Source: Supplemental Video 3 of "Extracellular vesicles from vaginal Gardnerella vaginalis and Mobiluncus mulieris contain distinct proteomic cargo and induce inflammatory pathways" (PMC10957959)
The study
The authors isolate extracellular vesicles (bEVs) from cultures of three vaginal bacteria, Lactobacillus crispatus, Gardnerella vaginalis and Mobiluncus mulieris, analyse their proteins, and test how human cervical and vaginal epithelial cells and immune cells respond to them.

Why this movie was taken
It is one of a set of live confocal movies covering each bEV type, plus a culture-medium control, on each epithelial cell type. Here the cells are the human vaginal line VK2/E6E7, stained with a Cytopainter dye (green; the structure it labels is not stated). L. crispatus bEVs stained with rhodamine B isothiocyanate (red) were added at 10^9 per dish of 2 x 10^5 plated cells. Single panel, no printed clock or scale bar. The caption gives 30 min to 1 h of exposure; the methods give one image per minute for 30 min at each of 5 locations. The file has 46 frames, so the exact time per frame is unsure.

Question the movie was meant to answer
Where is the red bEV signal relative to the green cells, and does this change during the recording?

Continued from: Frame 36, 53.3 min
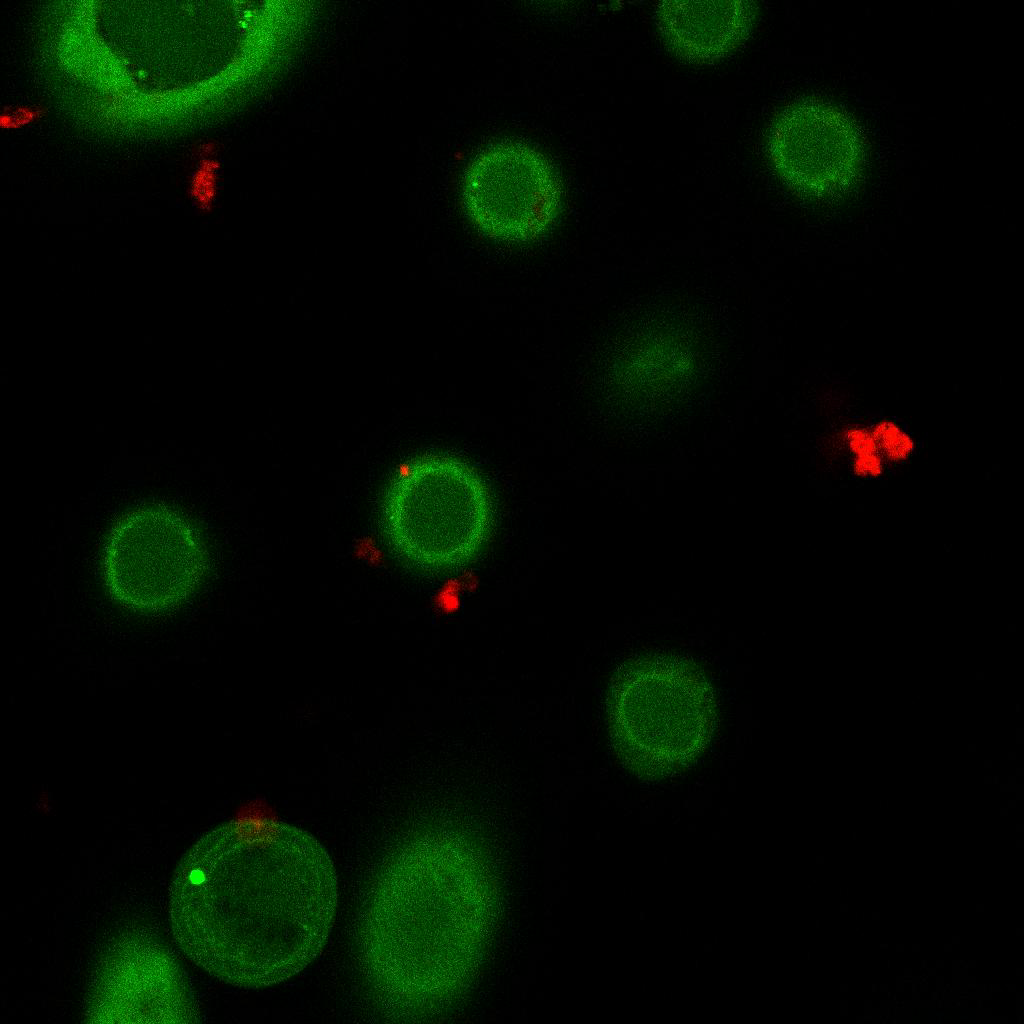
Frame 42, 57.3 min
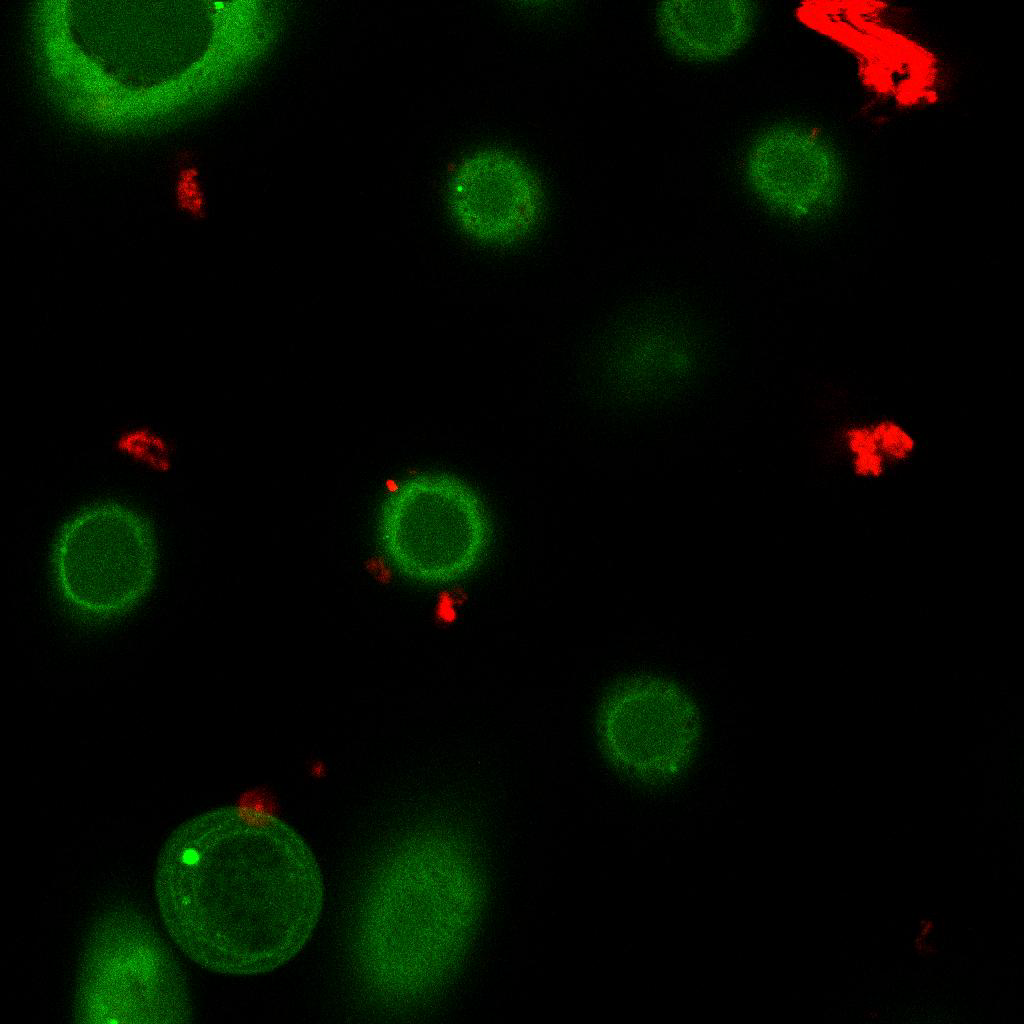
The central round cell adds evidence against uptake: its rhodamine spot moves outward again relative to the nucleus, from overlapping the Cytopainter-rich cytoplasm to just beyond its visible edge, over about four minutes. A clump on the surface or a protrusion, rolling or shifting with the cell, fits best. I would therefore rank an endosome lower still, though expulsion of internal cargo cannot be excluded.

The round cell at the lower left gives further evidence of attachment. Its marginal clump and bright internal punctum now turn together by about 12 to 14 degrees, reversing the clump's earlier slide, which suggests that the cell rotates with its clump bound. Such rolling suggests weak anchorage to the dish.

Medium brings in a cell-sized, sheet-like rhodamine mass beside the upper right cells that flips within a minute; matted vesicle material or dye precipitate is likely. Another aggregate passes above the left-hand cell without visible contact. The upper central cell's perinuclear patch dims, probably with focus.

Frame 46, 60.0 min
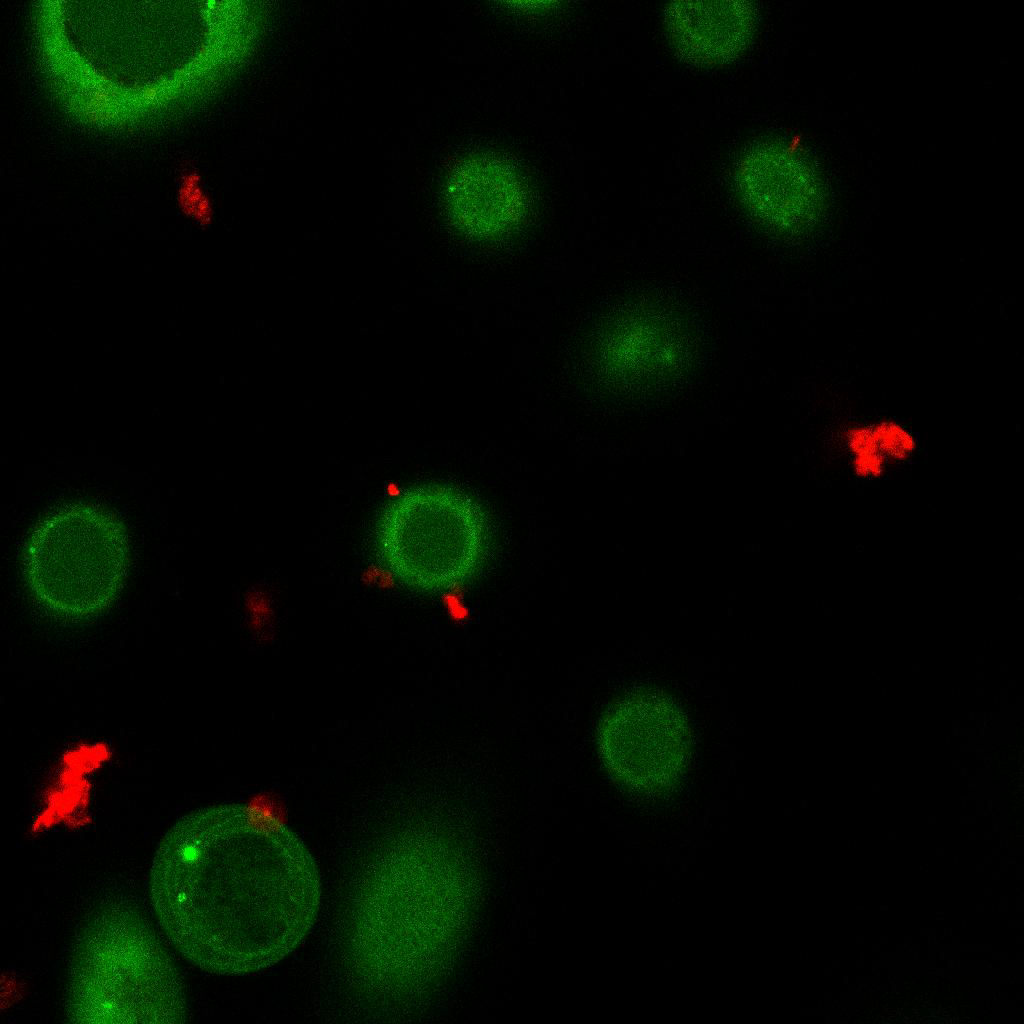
The cells end the recording with rhodamine-labelled vesicle material mainly outside or at their margins, and no clear accumulation inside. The largest cell now leaves its clump behind: the clump stops following while the cell keeps moving away, and the gap between them widens. Its long association therefore looks like a loose tether, perhaps to a thin out-of-focus edge or to material on the dish.

The central round cell's small spot lies clear of its visible Cytopainter edge, yet keeps company with the cell, further favouring surface attachment over an endosome. A thin rhodamine fragment likewise follows the margin of the upper right cell as it shifts.

In the lower-left round cell, the marginal clump moves about 10 degrees round the edge while the internal puncta turn 5 degrees or less. I would therefore weaken my claim of rigid rotation: the clump probably slides or rolls on the surface too. A second punctum brightens without rhodamine, so it offers no evidence of cargo delivery.

Flow still dominates free material. A hollow aggregate tumbles close past the left-hand cell without being captured, and large masses appear and vanish within a frame. The upper central cell loses its nuclear outline and its perinuclear patch together, suggesting a shifted section. Uptake of dim, single vesicles remains untested.

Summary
Vaginal epithelial cells met *L. crispatus* vesicle material that behaved mainly as large, sticky but loosely held clumps. At 30 min, rhodamine clumps already sat against the largest cell, the central round cell and the lower-left round cell. From 33 to 36 min, most travelled with their cells, while free aggregates moved within a minute or two, probably by fluid flow. Near 34.7 min both signals dimmed across the field and then recovered, with nuclear rims still sharp, probably an imaging change rather than a response.

From about 40 min, a small spot appeared over the central cell's nuclear rim. It swung outward and back several times, bright when outermost and dim when innermost, then lay outside the visible edge by 60 min, favouring surface attachment. The upper central cell kept a patch beside its nucleus until late in the movie, then lost both patch and nuclear outline from the section. The lower-left cell's clump went out of and back into focus at its margin, sliding as well as turning with the cell. The largest cell left its clump behind in the last few minutes.

Most cells shifted position and showed smaller or blurrier sections, consistent with changing depth, rounding or both. In other work, host cells endocytose vesicles of a related *Lactobacillus* [PMC8253831] and both endocytose and fuse with *Bacillus cereus* vesicles [PMC10184354]; neither process was seen directly here.

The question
The movie answers this partly. Most detectable rhodamine is outside the cells or at their margins at 30, 36, 45.3, 53.3 and 60 min. Its location changes through drift, arrival, sliding and rocking, but not through a visible crossing into cytoplasm or a general rise inside cells.

The main candidates for internal signal are the upper central cell's perinuclear patch (faint at 30 min, clear from 36 to 53.3 min) and faint specks in a few cells, already present at 30 min. The patch could equally lie in a deep surface fold. The culture-medium control on the same cell line also shows one perinuclear rhodamine patch and one clump following a cell margin, so neither pattern alone proves vesicle uptake. The control does lack the many large aggregates, which therefore probably come from the vesicle preparation, if display settings match. Uptake before recording, or of dim single vesicles, cannot be excluded from one optical section with depth changes.

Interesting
1. The upper central cell's patch occupies a Cytopainter-poor pocket that indents or overlaps the nuclear outline (36 and 45.3 min). It could be a large endocytic compartment or a surface invagination; confidence in either is low, because a control cell has a similar patch and another indents its nucleus without visible rhodamine. Z-stacks with membrane and lysosome markers, plus quenching of external dye and counts over many cells, would separate them.

2. Neighbouring cells move in different directions, some by one or two cell widths, while a probably settled aggregate stays nearly fixed from about 48 to 60 min. Control cells move comparable distances and several round up, so vesicles are not needed for this. I am fairly confident of relative movement, but not of its cause: crawling, weak adhesion or fluid flow. Adhesion staining and tracking against fixed beads would help.

3. The lower-left round cell's section enlarges, its radius growing by about a fifth, and reveals concentric membranes and bright puncta while most others shrink. A taller, loosely attached cell entering focus is likely; swelling or stress is possible. My confidence is moderate for depth and low for stress. Volume imaging with viability, endoplasmic reticulum and lysosome dyes would decide.

